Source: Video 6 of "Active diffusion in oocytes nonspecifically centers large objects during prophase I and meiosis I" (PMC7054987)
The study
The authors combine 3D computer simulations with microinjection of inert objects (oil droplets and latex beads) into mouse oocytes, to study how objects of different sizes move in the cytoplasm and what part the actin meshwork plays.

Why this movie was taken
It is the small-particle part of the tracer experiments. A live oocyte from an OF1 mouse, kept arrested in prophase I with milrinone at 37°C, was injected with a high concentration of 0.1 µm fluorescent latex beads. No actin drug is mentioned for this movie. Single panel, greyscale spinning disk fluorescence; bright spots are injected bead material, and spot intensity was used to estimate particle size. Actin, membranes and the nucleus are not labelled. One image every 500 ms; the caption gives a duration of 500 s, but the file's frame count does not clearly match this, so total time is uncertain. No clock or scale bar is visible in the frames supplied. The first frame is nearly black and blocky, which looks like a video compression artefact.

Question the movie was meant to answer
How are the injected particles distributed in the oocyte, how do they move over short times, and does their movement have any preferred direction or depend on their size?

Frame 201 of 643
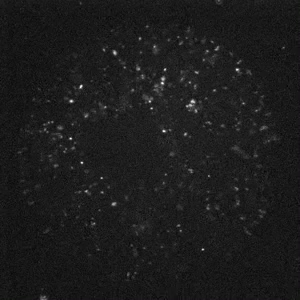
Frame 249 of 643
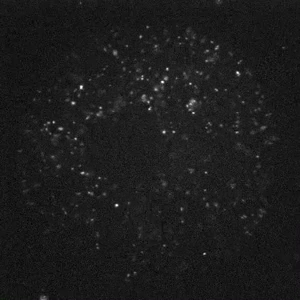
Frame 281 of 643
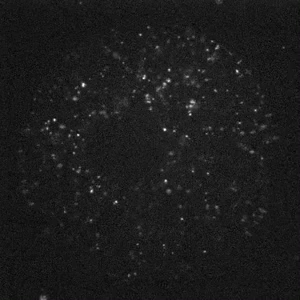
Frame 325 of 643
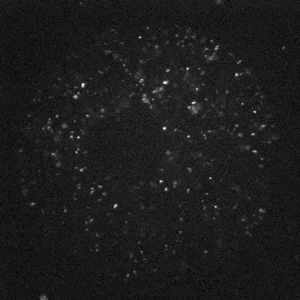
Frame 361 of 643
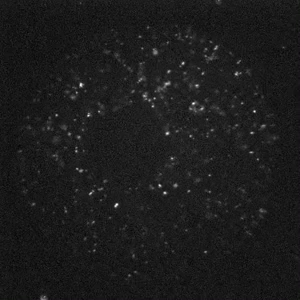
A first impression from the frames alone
Passive beads move in coherent patches that shear past nearly still neighbours and then reverse. Neighbouring beads repeatedly travel 1-3 µm together while beads a few microns away stay still or move the other way (201-249, 361-391, 391-439, 532-551). The summary's displacement correlation is about 0.5 at 1.5-3 µm and zero beyond 12 µm. Independent diffusion should not give this. A deforming actin mesh, passing large vesicles or organelles, or local flow could. The correlation length may report the mesh or stirring scale, which single-bead mobility misses.

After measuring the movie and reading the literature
Small beads ride shared cytoplasm motion in oocytes
In the one bead-injected mouse egg cell that could be examined, tiny beads within several micrometres of each other moved together rather than independently, as if carried by random stirring of the cytoplasm; whether actin drives it in that cell was not tested.

Three things were claimed: beads move together in patches, shear past still neighbours, and reverse. Only the first stands, and only in the single bead oocyte filmed. Nothing was done to actin in that oocyte, so its driver is untested.

I tracked about 230 spots per frame. At lag 5, correlation along and across the pair axis is 0.60 and 0.48 at about 1.5 µm, 0.26 and 0.16 at about 5 µm, and gone beyond 13 µm. It is positive in 56 of 56 time windows out to 6 µm, in 54 of 56 at 6-9 µm, and in 8 of 8 sectors of the cell out to 6 µm; shuffled beads give zero. Drift and compression grids do not explain it. Removing a cubic field keeps near pairs correlated (0.53/0.37) but ends the range by about 8 µm, so slow whole-cell modes supply part of it.

Shear and reversal fail. A smooth random field gives as many still or opposed neighbours (12% and 7%, against 11% and 5.5%), and 145 coherent patches reversed 30% and continued 32% of the time. Slow cortical beads supply some quiet neighbours.

Covariance along the axis falls roughly as 1/r from 2 to 8 µm. Its ratio to the transverse part is 2 near 6 µm, though lower closer in and higher further out. Shared motion of a nearly incompressible medium is the simplest reading, and it needs no mesh length. Bright spots are not slower than dim ones at matched depth. The paper's much larger droplets do move less, so this holds only for small objects.

For actin there is only a proxy. Bright-field texture covariance at 5-6.5 µm was higher in 22 of 22 windows of one untreated oocyte than in any of 27 windows of one Cyto D oocyte, and planted flows as small as 0.03 µm rms were recovered there. These are one oocyte each. The paper's own droplet MSDs, 29 against 14 oocytes, point the same way.

The source analyses beads singly and calls small simulated objects thermally dominated. I found no pair analysis. The same group later mapped random actin-driven stirring in mouse oocytes (PMC9424315), so the physics is expected. What is left as new is the distance dependence for inert beads, and that beads within a cell are not independent: the variance of their mean radial displacement is 2.3-4.5 times the independent value. I did not recompute the paper's test. Deciding test: two-point analysis of several bead oocytes with and without Cyto D.

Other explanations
(a) Drift, realignment or codec block motion: rejected. Survives mean and affine removal, near-pair part survives cubic removal; no block effect over all grid offsets; an immobile spot outside the cell has sd 0.16/0.13 px. 0.03.
(b) Fragments of one aggregate or optical overlap: may add below ~2 µm, cannot explain 3-9 µm (56 and 54 of 56 windows). Sole cause 0.03.
(c) Nucleus carrying its surroundings: near-nucleus correlation is longer-ranged (0.23 vs 0.08 at 8-10 µm), but beads >~8 µm away still give 0.49 at 1.5-3 µm. Sole cause 0.05. Whole-cell slow modes contribute, since cubic removal cuts the range.
(d) Elastic mesh deformation with recoil rather than viscous flow: patches reverse at chance; -0.17 at lag 30 could be weak recoil or survivorship of tracked spots. Not separable; share 0.3 within the main explanation.
(e) Passing organelles or vesicles as sources: compatible, unlabelled, cannot tell.
(f) Purely thermal hydrodynamic coupling: needs an effective radius ~2-3 µm (2*r*L/MSD) for objects 0.1-2 µm across; V5 also argues against. 0.05.
(g) Beads adhering to actin or organelles rather than trapped in fluid: not excluded.

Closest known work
Nearest opened: PMC9424315 (Nat Commun 2022; passages read). Mouse oocytes show random cytoplasmic stirring, attributed mainly to F-actin and myosin, mapped by STICS in bright field and compared with Fmn2-/-. Same: random, actin-dependent movement of the cytoplasm. Differs: no injected beads and, in passages read, no pair correlation or correlation length. Left as new: the distance dependence, along and across the pair axis, for inert beads in one oocyte.
PMC5688094 (Drosophila oocyte, 2017; passages read): vesicle and F-actin motion strongly correlated; actin a main source of active diffusion. Differs: species, DDM/PIV, endogenous vesicles.
PMC4966953 (C. elegans embryos and mouse oocytes; abstract opening only, not opened): hydrodynamic interconnection in cortex-driven streaming.
PMC7054987 (source; passages read): same beads, analysed singly.
Two-point microrheology in cells is established (established knowledge, not retrieved). Ten searches; closed-access papers, including Almonacid 2015, not read.

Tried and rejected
Went against the first reader: shear excess (none over a smooth field), collective reversal (chance), mesh-size reading (not needed).
Went against or weakened my reading: cubic removal brings correlation to ~0 by 8 µm; L/T is not 2 except near 6 µm; heavy tails; Gaussian surrogate is approximate and overestimates relative displacement (0.60 vs 0.47 µm²) and underestimates comoving neighbours (43% vs 51%); V5 is above zero in 19 of 27 windows, so not wholly still; V5 also correlates faintly at long range (L 0.08 at 10-13 µm). Brightness against mobility: no slowing, but near the cortex bright spots move more (rho 0.38) and slightly so deep (rho 0.11, p 0.046), perhaps because dim tracks are short or out of focus. Droplets contradict any general size-independence: the paper's D is 0.072 µm²/min (~0.07 µm² 2D MSD in 15 s) against 0.3-0.9 µm² for beads deeper than 6 µm at lag 15 (if 1 s per kept frame).
Tested and passed: codec grids, time-shift, shuffle, sectors, planted flow.
Could not be run: drug treatment of beads, labelled actin, second bead oocyte, raw stack, 3D. Absolute rates uncertain: V4 stamps run to 248 s over 150 frames. V4/V5 windows overlap below ~4 µm, so only larger separations were used.

